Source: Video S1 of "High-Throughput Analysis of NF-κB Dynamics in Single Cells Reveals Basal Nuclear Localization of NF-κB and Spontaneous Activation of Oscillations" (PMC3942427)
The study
The authors film living mouse embryonic fibroblasts from a GFP-p65 knock-in mouse, in which the NF-κB subunit p65 carries GFP, and develop software that finds and tracks each cell and measures the share of GFP-p65 in its nucleus over time, with or without TNF-α.

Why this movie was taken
It is one of four control movies on the imaging conditions (stained and non-stained cells, each in the Hoechst and GFP channels). This one shows only the Hoechst channel of stained cells: nuclei are blue, labelled with the live DNA dye Hoechst 33342 (50 ng/ml, added 1 hour before the experiment) and excited at 405 nm. GFP-p65 is not shown. Single panel; confocal, 20× objective, open pinhole, optical slice about 10.7 µm, meant to contain the whole cell thickness. Total time 15 h; the methods give one image every 6 min, which fits the 150 frames. No clock or scale bar is visible in the two frames seen. Whether TNF-α was added is not stated for this movie.

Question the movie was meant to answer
How do cells stained with this dye and imaged this way fare over a long recording, in survival and in division, and can their nuclei be followed?

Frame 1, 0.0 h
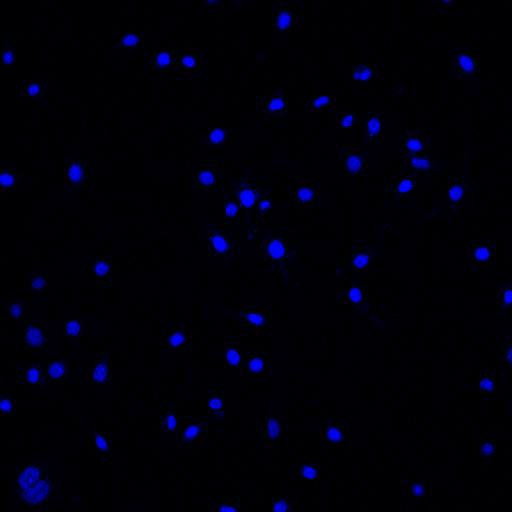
These are mouse embryonic fibroblasts, flat, crawling cells that we see only through their DNA. Hoechst 33342 crosses the living membrane and binds the minor groove of AT-rich DNA, so each nucleus marks one cell while most of the cytoplasm stays dark. In the larger study, these nuclear outlines are needed to measure how much GFP-p65 has moved from cytoplasm to nucleus. The test here is whether the labelling itself is harmless: bound dye can interfere with DNA-handling enzymes, and repeated 405 nm excitation can damage DNA, stalling the cell cycle or killing cells. Cultured fibroblasts commonly divide about once a day, so in 15 h a healthy population should produce some mitoses.

At the start the population looks mostly in interphase. About sixty nuclei, counting those cut by the edges, are mostly smooth and oval, with no clear metaphase plate and no obvious apoptotic fragmentation, though a few are small or lobed. Their signal varies, probably with DNA content, chromatin compaction, dye uptake and height in the slice. In one corner, two very large, dimmer nuclei touch, with dark patches that are probably nucleoli. The companion GFP movie of the same field shows a single broad cytoplasm around them, so they probably belong to one binucleate, perhaps polyploid, cell. The sparse spacing leaves room to migrate and should make tracking easier.

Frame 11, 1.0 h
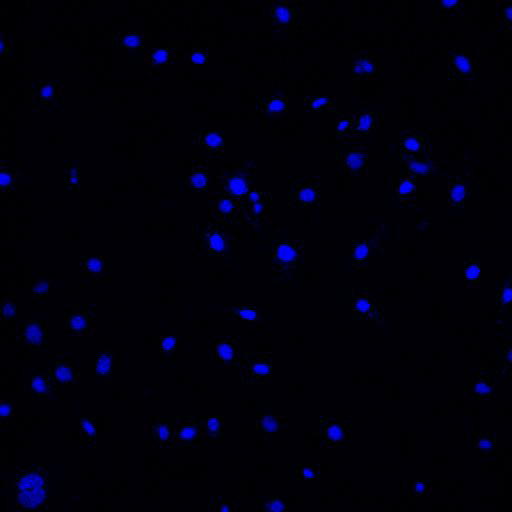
At least one fibroblast has probably just divided, an early sign that stained, illuminated cells can still separate their chromosomes. In the central cluster, the small compact nucleus beside the large bright one stays single until about 0.5 h, then becomes two similar bodies by 0.7 h. Both look slightly larger by 1.0 h, as expected if daughter chromatin is decondensing after anaphase. My first note may therefore have mistaken a mitotic cell for a small interphase nucleus.

A second cell, toward the left edge, is less certain. Its large oval nucleus shrinks within about 20 to 30 minutes and ends as two dim, unequal bodies. Chromosome condensation and separation could fit this timing, with cell rounding lifting DNA partly out of the slice, but so could apoptotic condensation and fragmentation. Re-expansion would favour division.

Elsewhere most nuclei persist, and some move about one nuclear diameter in different directions, so these cells are migrating. The paired giant nuclei turn together, weakly supporting one binucleate cell.

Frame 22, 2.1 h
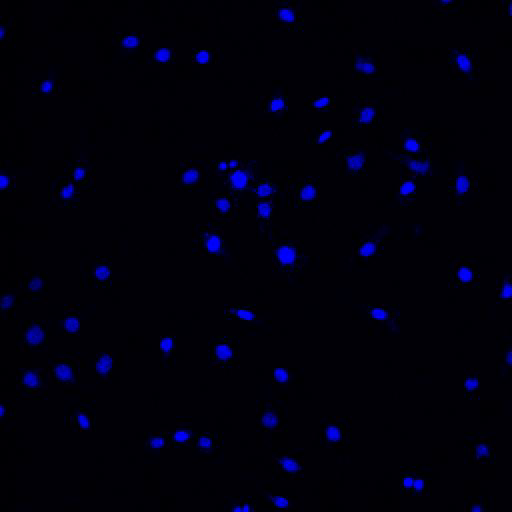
Fibroblasts keep completing mitosis despite the dye and repeated 405 nm exposure. The uncertain left-edge cell now reads as a division: its two bodies separate and enlarge into a pair of nuclei, so apoptosis is unlikely. The central daughters also enlarge, fitting chromatin decondensation after nuclear envelopes re-form.

Just above that pair, a third cell shows most of the sequence. Its oval nucleus becomes a small compact body between 1.2 and 1.4 h, narrows to a plate-like shape, probably metaphase seen edge-on, and splits by 1.9 h. This suggests that its spindle checkpoint was satisfied without a long arrest. A compact nucleus toward the lower right becomes two touching bodies by 1.4 h and shows a dark gap between them at 1.7 to 1.9 h. With no plate seen first, it may be a division or a rounded binucleate cell re-spreading. A small pair at the bottom edge may be a further division.

Near the bottom, one nucleus stays compact until about 1.5 h, then re-expands to a full oval without dividing, so compaction alone does not mean mitosis in these cells.

The giant paired nuclei leave abruptly: between 1.1 and 1.2 h they snap to the field's edge and shrink, with only a dim rim still visible there. That speed fits a spread cell recoiling as its attachments give way, rather than crawling or death.

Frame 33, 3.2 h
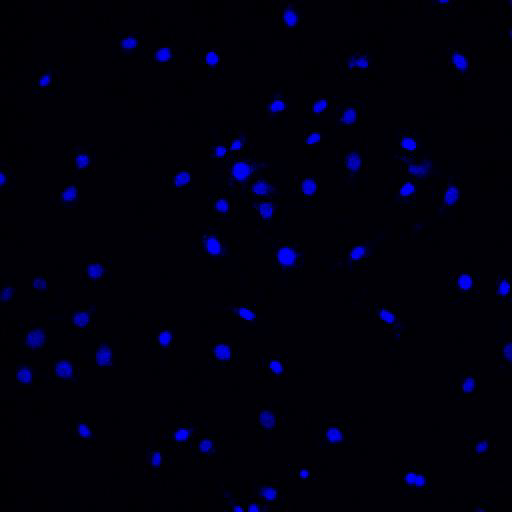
The fibroblasts that divided earlier are now leaving mitosis. In the daughter pair above the large bright central nucleus, both nuclei enlarge and move apart, and the older central and left-edge pairs remain intact. Swelling fits chromatin decondensation and nuclear import after the envelope re-forms, while separation probably reflects daughters re-spreading and crawling apart. The small bottom-edge pair also separates, strengthening the case for division there.

The lower-right pair does the opposite: its two nuclei, parted by a dark gap earlier, come back into contact by about 2.4 h and stay together. The companion GFP movie shows one continuous cytoplasm around both, so they probably share a cell, either because cytokinesis failed or because the cell was binucleate from the start.

Near the bottom, the fibroblast that compacted and recovered earlier does so again: its elongated nucleus becomes a small, compact body between 2.5 and 2.8 h and is still single at 3.2 h. Prometaphase and apoptotic condensation are possible, but a repeat in a cell that recovered undivided suggests reversible rounding.

Most other nuclei persist with modest migration and no clear fragmentation, so there is no sign yet of widespread dye or light toxicity.

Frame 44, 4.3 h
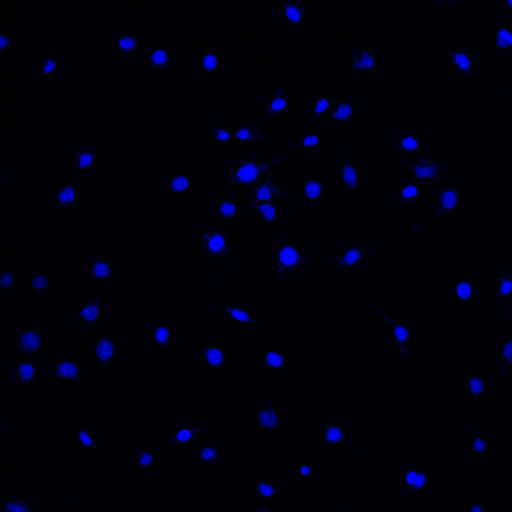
The fibroblasts now mostly migrate, and no nucleus clearly enters or completes division. A cell right of centre shows this best: its nucleus advances steadily by about one nuclear length, with a faint streak behind it, probably cytoplasm in a retracting tail. Others cross the field's edges. The small bottom-edge pair leaves by 4.1 h, so a nucleus lost there is not a death. A giant nucleus starts to re-enter at the lower-left corner from about 3.9 h, close to where the giant pair recoiled away, so that cell probably survived and is re-spreading. At the upper right edge a compact cell with a notched nucleus comes in.

The compact nucleus near the bottom opens fully: by 3.7 to 3.9 h it covers more than twice its compact area, as large as before it shrank, then collapses again by 4.1 h, still single. A turning metaphase plate could not regain a full interphase nucleus, and a dying cell would not be expected to. The cell is probably rounding and re-spreading, with its nucleus flattening and drawing up each time.

The lower-right sisters still touch. Most other nuclei stay intact, so widespread toxicity is still not apparent.

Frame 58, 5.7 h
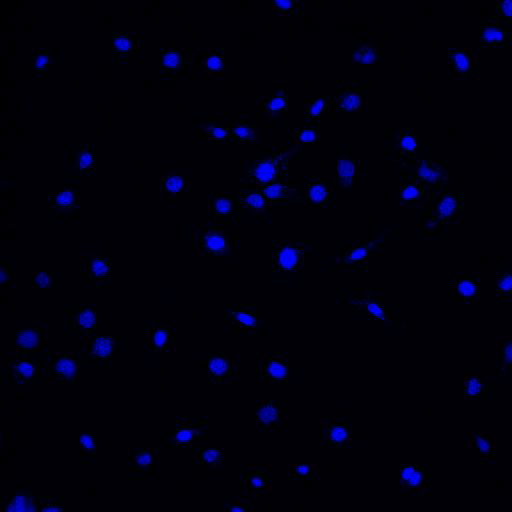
The fibroblasts spend this interval polarising and crawling, and none clearly divides. The cell right of centre reverses: having moved away from its faint streak until 4.3 h, it now goes back about two nuclear lengths toward it, so its former tail side becomes its front. Such switching is typical of a spindle-shaped fibroblast pulled by adhesions at both ends. Above it, another nucleus elongates along faint processes at both ends, as a bipolar fibroblast's would. The large bright central nucleus shifts about one diameter, again with a process ahead. The two nuclei below it, sisters from the first division, pivot around each other but remain separate.

The unstable cell near the bottom runs through two more cycles. Its nucleus opens fully at 4.6 to 4.7 h, collapses by 4.8 h, opens again at about 5.6 h and is small once more at 5.7 h. Full recovery each time makes prolonged mitotic arrest or death unlikely. A neighbouring oval nucleus shrinks between 5.6 and 5.7 h; transient rounding is likely there too, though mitotic entry is possible. The lower-right sisters rotate together yet still touch, compatible with two nuclei in one cell. Most other nuclei remain intact, so there is no widespread death.

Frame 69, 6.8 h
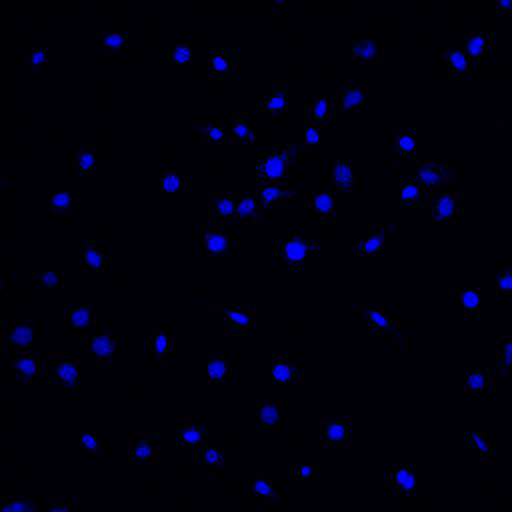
The fibroblasts mostly keep crawling in interphase, and none clearly divides. Migration is stop-and-go: the bipolar cell above the one right of centre advances about one nuclear length until roughly 6.2 h, then nearly stops while its nucleus becomes rounder, probably as its leading attachment stops pulling. The cell right of centre itself turns again and drifts back less than a nuclear length. Below the large central nucleus, the former pivoting partners drift apart, one approaching another neighbour. Near the lower right edge, a nucleus narrows into a dim, tapered sliver, more like a stretched or tilted cell than condensed mitotic chromatin.

The neighbour I suspected of entering mitosis regains a larger oval nucleus by 6.1 h without separating, so its shrinkage was temporary rounding or tilting. Beside it, the unstable cell's compact nucleus also opens at 6.1 to 6.4 h, to about twice its compact area, then collapses by 6.5 h. Two adjacent cells with reversible compaction suggest weak or changing adhesion rather than a cell-cycle event. The lower-right sisters still touch. Almost all other nuclei persist, apart from edge crossings, so widespread death remains absent.

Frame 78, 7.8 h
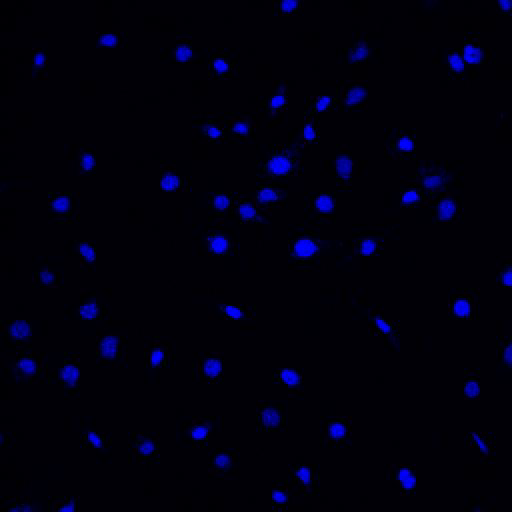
The unstable fibroblast near the bottom re-spreads again. Its nucleus, compact since about 6.5 h, enlarges from 7.4 h into one irregular body, with no sister seen separating. It is the sixth recovery since the recording began, and no compact phase has lasted more than about an hour. That rules against a single long mitotic arrest ending in slippage; repeated loss and recovery of adhesion fits better. Whether dye or light played any part cannot be told from one cell.

Elsewhere, crawling continues without a clear division. The lower large central nucleus advances about half a diameter toward its process, while its bipolar neighbour rounds up as its long process fades, probably by retraction. At the upper right, a cell that came in from the edge settles beside a stationary neighbour. Its nucleus, already notched on arrival, now looks multilobed. The companion GFP movie shows this cell as compact and bright, so it is probably barely spread, and folding or true nuclear lobes are both possible. The lower-right sisters still touch, and widespread death remains absent.

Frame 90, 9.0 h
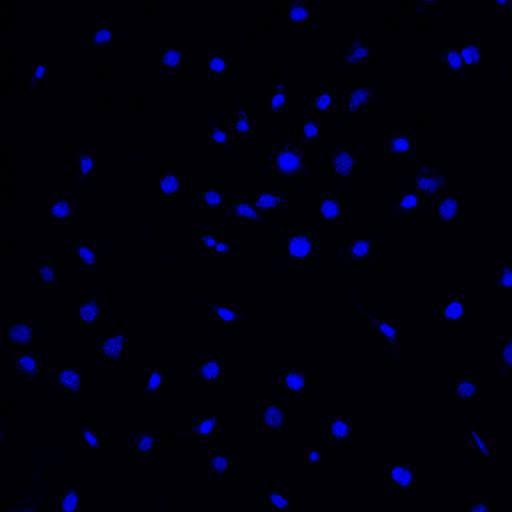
A fibroblast left of the lower large central nucleus completes a clear mitosis, the first since the early hours. Its nucleus is large at 7.8 h, elongates by 8.0 h and collapses into a compact, irregular body by 8.2 h. A narrow plate at 8.4 to 8.6 h gives way by 8.8 h to two bodies, lying along the axis perpendicular to it, as expected when a spindle pulls sister chromatids apart. Condensation to separation takes about 30 to 40 minutes, so the checkpoint was satisfied promptly even after eight hours of dye and illumination.

The unstable cell near the bottom collapses again. Its irregular nucleus, open for more than an hour, becomes a small, round body between 8.6 and 8.8 h and shifts about one nuclear length. The sudden shift fits a stretched cell recoiling as an attachment gives way; it differs from the dividing cell in showing neither a plate nor two separating bodies.

The lower-right sisters still touch. Other nuclei persist and migrate modestly.

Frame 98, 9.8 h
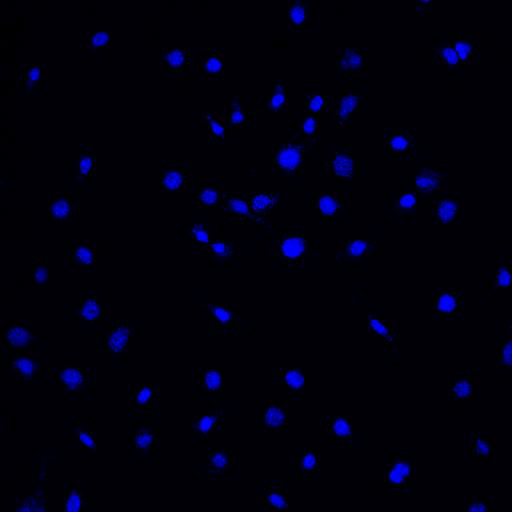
The newly divided fibroblast left of the lower large central nucleus is leaving mitosis. Its two daughters, almost touching at 9.0 h, move apart until their centres are nearly twice as far apart, and both enlarge, as expected when chromatin decondenses inside re-formed envelopes. Each nucleus tapers toward its sister, with faint signal on its outer side. The companion GFP movie places cytoplasm on those outer sides, so the faint signal is probably perinuclear. The tapering may mean the sisters still pull on each other, perhaps through an intercellular bridge not yet cut.

The unstable cell near the bottom stays compact until about 9.6 h, then opens into a single oval nucleus by 9.8 h. Another full recovery makes death unlikely and again favours reversible rounding from unstable adhesion. The sliver-like nucleus at the lower right also shortens and widens after 9.3 h, showing that its thinness was reversible deformation or tilt.

Above the new daughters, one nucleus turns patchy by 9.8 h; this could be prophase condensation, but one frame is not enough to tell. The lower-right sisters form a clearer two-lobed pair yet still touch. No nucleus visibly fragments.

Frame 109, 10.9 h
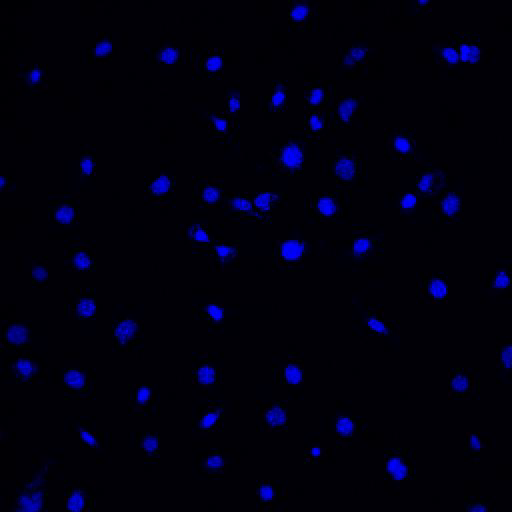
The fibroblasts stay mostly in interphase, with no new division. The lower-right sisters turn together by roughly a quarter turn without parting, which further supports two nuclei sharing one cell.

Near the bottom, two neighbours with a history of transient compaction repeat it. The lower nucleus shrinks around 10.1 to 10.3 h and re-expands by 10.5 h, too briefly for a mitosis with no separation. The one above it, the unstable cell that has collapsed and recovered throughout, contracts sharply between 10.3 and 10.5 h and jumps about a nuclear length; it is still single at 10.9 h. Its record makes rounding likelier than mitosis or early death.

The patchy nucleus above the recent daughters never forms a plate, so prophase is now unlikely; it becomes irregular, probably folded. The daughters stay apart, each still drawn to a point on the side facing its sister, with faint signal on the far side. In the upper-right pair, the right-hand nucleus grows more lobed without first condensing. Its compact cell begins to flatten in the companion GFP movie, so pre-existing folds or lobes are probably spreading out, rather than a division starting.

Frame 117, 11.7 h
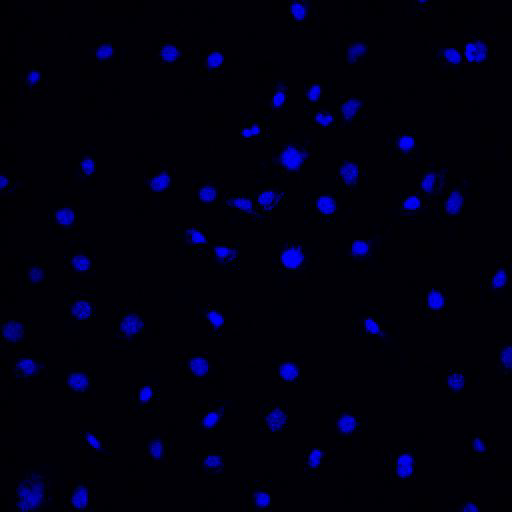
Two sister fibroblasts above and left of the upper large central nucleus lose their spread grip on the dish. They are the daughters of the third early division, and their nuclei had stayed small and about two nuclear lengths apart since about 4 h. From 11.0 h the lower nucleus shrinks and draws toward its sister. Between 11.3 and 11.4 h both move together by more than a nuclear diameter, ending as a compact, touching pair. Two nuclei enter and two remain, so this is not a division. The companion GFP movie shows both cells rounding at the same time. Sisters recoiling as a unit suggests that they are still joined, perhaps by an uncut intercellular bridge, although ordinary adhesion between neighbours could do the same.

Near the bottom, the unstable cell stays compact until 11.5 h, then re-expands and is two-lobed by 11.7 h. After so many undivided recoveries, re-spreading with a folded nucleus is likelier than chromosome separation.

To the right of the recoiling pair, another nucleus becomes strongly lobed without condensing, suggesting deformation. The lower-right sisters rotate further yet still touch. No nucleus clearly fragments.

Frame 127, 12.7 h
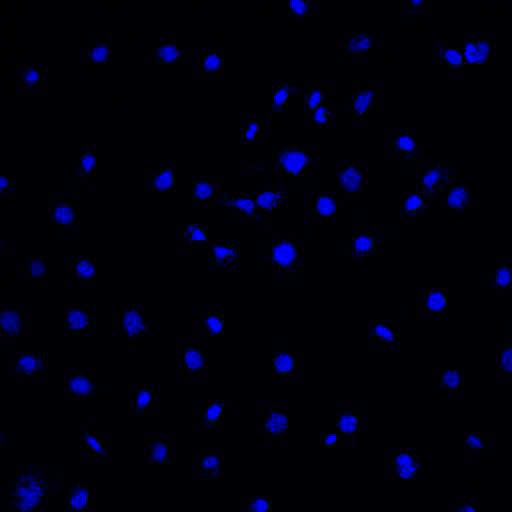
The unstable fibroblast near the bottom goes through another rounding cycle, which again points to unstable adhesion. Its nucleus, two-lobed at 11.7 h, never separates into two, so the lobes were probably a fold. By 12.4 h the nucleus is stretched toward the neighbour above and to the right, and the companion GFP movie shows a thin process reaching that way. By 12.5 h it has jumped more than a nuclear length in that direction and become a small compact body. Stretching followed by a sudden jump fits a cell pulling forward until its rear attachment gives way, then recoiling and rounding.

The sister pair that recoiled earlier pivots to a steeper angle by 12.4 h without parting, and its two nuclei stay small and bright. That fits two rounded cells still joined or adhering, or one cell again containing both nuclei if their bridge has regressed. Nearby, the strongly lobed nucleus draws up against its upper neighbour and remains notched. The lower-right sisters still touch. No fibroblast clearly divides, and none visibly fragments.

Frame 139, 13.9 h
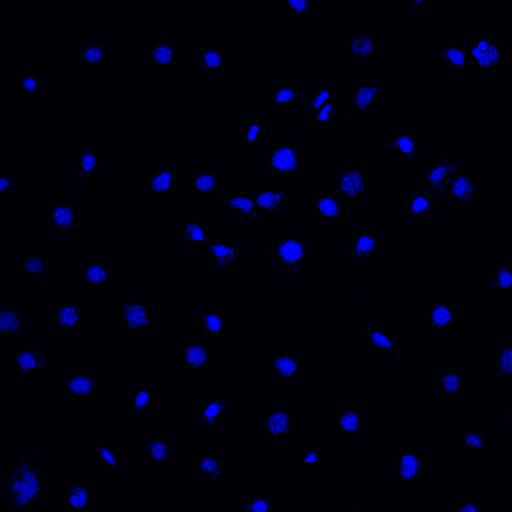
The unstable fibroblast near the bottom runs through another stretch-and-recoil cycle. Its compact nucleus re-expands by about 13.1 h beside its neighbour, then stretches slowly, most by 13.7 h. By 13.9 h it has snapped back, away from the neighbour, more than a nuclear length and is small again. Slow elongation and abrupt release fit actomyosin tension building against an attachment, perhaps to the neighbour, until it fails.

The lower-right sisters now share one oval outline in which two lobes remain faintly marked. Given their earlier dark gap and the single cytoplasm in the companion GFP movie, two overlapping nuclei in one cell remain likelier than one bilobed nucleus. The upper-right lobed nucleus grows more irregular without condensing. The lower large central nucleus drifts about half a diameter, then reverses after 13.3 h, so its crawling lacks persistence.

The population has also changed slowly: the median nucleus now covers about half as much area again as at the start, and few cells have divided. Growth and DNA replication without mitosis would do this, as would cell flattening; slow dye uptake could add to it. No nucleus clearly divides or fragments, so survival looks good while a stalled cell cycle becomes plausible.

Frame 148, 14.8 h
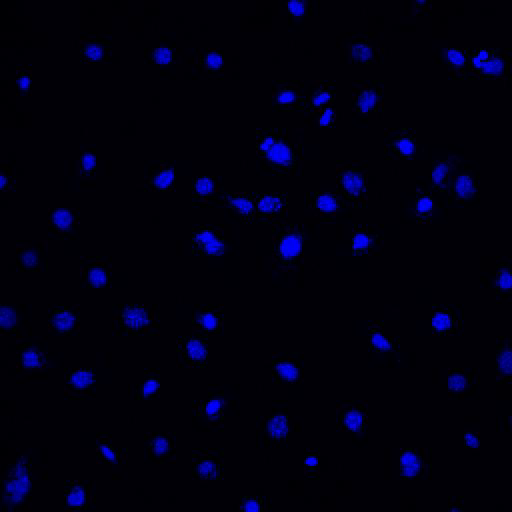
The fibroblasts end the recording still crawling and tugging on one another, and a second pair of sisters comes back together. Left of the lower large central nucleus, the daughters of the 8.8 h mitosis stay apart until about 14.0 h, their nuclei tapering toward each other, then draw together until the nuclei touch by 14.4 h. Return along the axis of their tapers suggests that they were never fully cut apart, perhaps held by an intercellular bridge, although neighbour adhesion and contraction could also do it. The earlier recoiled sisters, beside the upper large central nucleus, jump about a nuclear length toward it between 14.2 and 14.3 h, then close in until they touch it, still moving as one.

The upper-right lobed nucleus now resolves into two small, bright bodies beside a larger, dimmer one. The companion GFP movie shows all of them inside one cytoplasm that has been spreading for hours. They are therefore probably lobes or micronuclei of one cell, revealed as it flattens, rather than apoptotic fragments. The unstable bottom cell stays compact, without dividing or fragmenting.

Nearly sixty nuclei remain, most intact, so survival over 15 h looks good, but mitoses clustered early.

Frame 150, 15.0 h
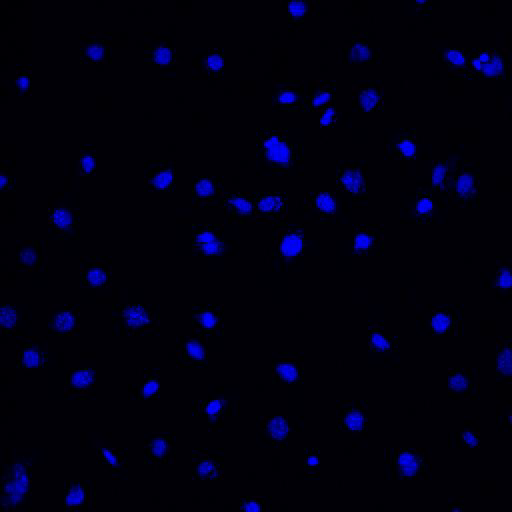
The fibroblasts barely change in these last 12 minutes: they neither divide nor newly fragment. The compact sister pair beside the upper large central nucleus presses in further, so its DNA signal now runs into that of its neighbour. The lobes stay small and bright and move as one, which fits rounded cells sliding over or against another. Their nuclei are probably overlapping in projection, since this thick optical slice cannot separate stacked cells; nothing here shows nuclear fusion.

The two small bodies beside the larger upper-right nucleus persist without multiplying, so apoptotic fragmentation gains no support. The unstable cell near the bottom remains compact and single.

Over 15 h nearly all cells survived, but few divided after the first two hours. Meanwhile the median nucleus grew by about 60% in projected area and its total Hoechst signal by about 45%. Cells that replicate or grow but do not enter mitosis would look like this, so a G2 delay is plausible; flattening and slow dye uptake could also contribute. In the companion unstained movie, by contrast, at least six cells round up and split between 2 and 15 h, which points to the dye, alone or with light, rather than the culture. Contacts and overlaps remain the weak point for tracking.

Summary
Mouse embryonic fibroblasts divide by condensing and segregating chromosomes; between divisions, actomyosin pulling on adhesions moves and deforms them. Hoechst-stained DNA reveals both only through the nuclei. Three divisions occur by about 1.9 h: beside the upper large nucleus (0.6 h), at the left edge (about 1 h) and just above the first. A bottom-edge division is possible. A lower-right pair of nuclei appears at 1.4 h, parts briefly at 1.7 to 1.9 h, then comes back together for good. The only clear later mitosis runs from 8.2 to 8.8 h; its daughters stay apart until about 14 h, then touch again. The daughters of the third early division likewise recoil into a touching pair at 11.4 h.

Otherwise the cells crawl, stretch and recoil. One bottom cell compacts ten times and recovers nine. The giant binucleate cell recoils out of the lower-left corner at 1.2 h and is probably the one that re-enters from 3.9 h. About sixty nuclei are present at start and end, and the median nucleus grows by roughly 60% in area.

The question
Survival is good: no nucleus inside the field is seen to die, although edge crossings prevent an exact count. Division is not normal. After the first two hours, one clear mitosis occurs in about sixty cells, while the companion unstained field shows at least six, spread up to 11.4 h. The unstained cells were also filmed in the Hoechst channel, so light alone is a poor explanation if exposure was matched; dye, or dye plus light, probably slows the cycle. In retinal pigment epithelial cells, 57 nM Hoechst 33342 already slowed proliferation [PMC11468280]; 50 ng/ml is about 90 nM. The related dye SiR-Hoechst causes DNA damage responses and G2 arrest [PMC5962532]. Nuclei enlarging without dividing fit such a delay, but this is one field each, and a few unstained cells round up and stay round. TNF-α treatment is unstated; the companion GFP movie shows p65 mostly cytoplasmic, with no obvious shared nuclear wave. Nuclei are mostly trackable, but the lower-right pair and the merged outlines near the central nuclei would challenge segmentation.

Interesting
1. Three pairs of sister or apparent sister nuclei come back together: the lower-right pair by 2.4 h, the third division's at 11.4 h and the 8.8 h mitosis's at 14.4 h. The last two tapered toward each other first. Incomplete cytokinesis is plausible; confidence is moderate for the lower-right pair, which lies in one cytoplasm in the GFP movie, and low for the others, where adhesion could suffice. Unresolved chromatin bridges can delay abscission or cause furrow regression [PMC8699595]. Membrane, midbody and DNA-bridge markers, with unstained and low-light controls, would test it.

2. The bottom cell's nucleus swings between about 90 and 200 pixels in area roughly every hour and a half, and no closed compact phase lasts much over an hour. Repeated rounding from unstable adhesion is likely; mitotic arrest and slippage are unlikely. Rounding could also distort measured nuclear p65 by stacking cytoplasm over the nucleus. An adhesion marker would test this.

3. The upper-right cell enters compact and with a notched nucleus at about 4 h, spreads after about 11 h, and shows two small bright bodies beside a larger nucleus by 14.8 h, all in one cytoplasm. A multilobed or micronucleated nucleus revealed by flattening is likelier than apoptosis; confidence is moderate. Confocal z-stacks with lamin and γH2AX staining would distinguish these.

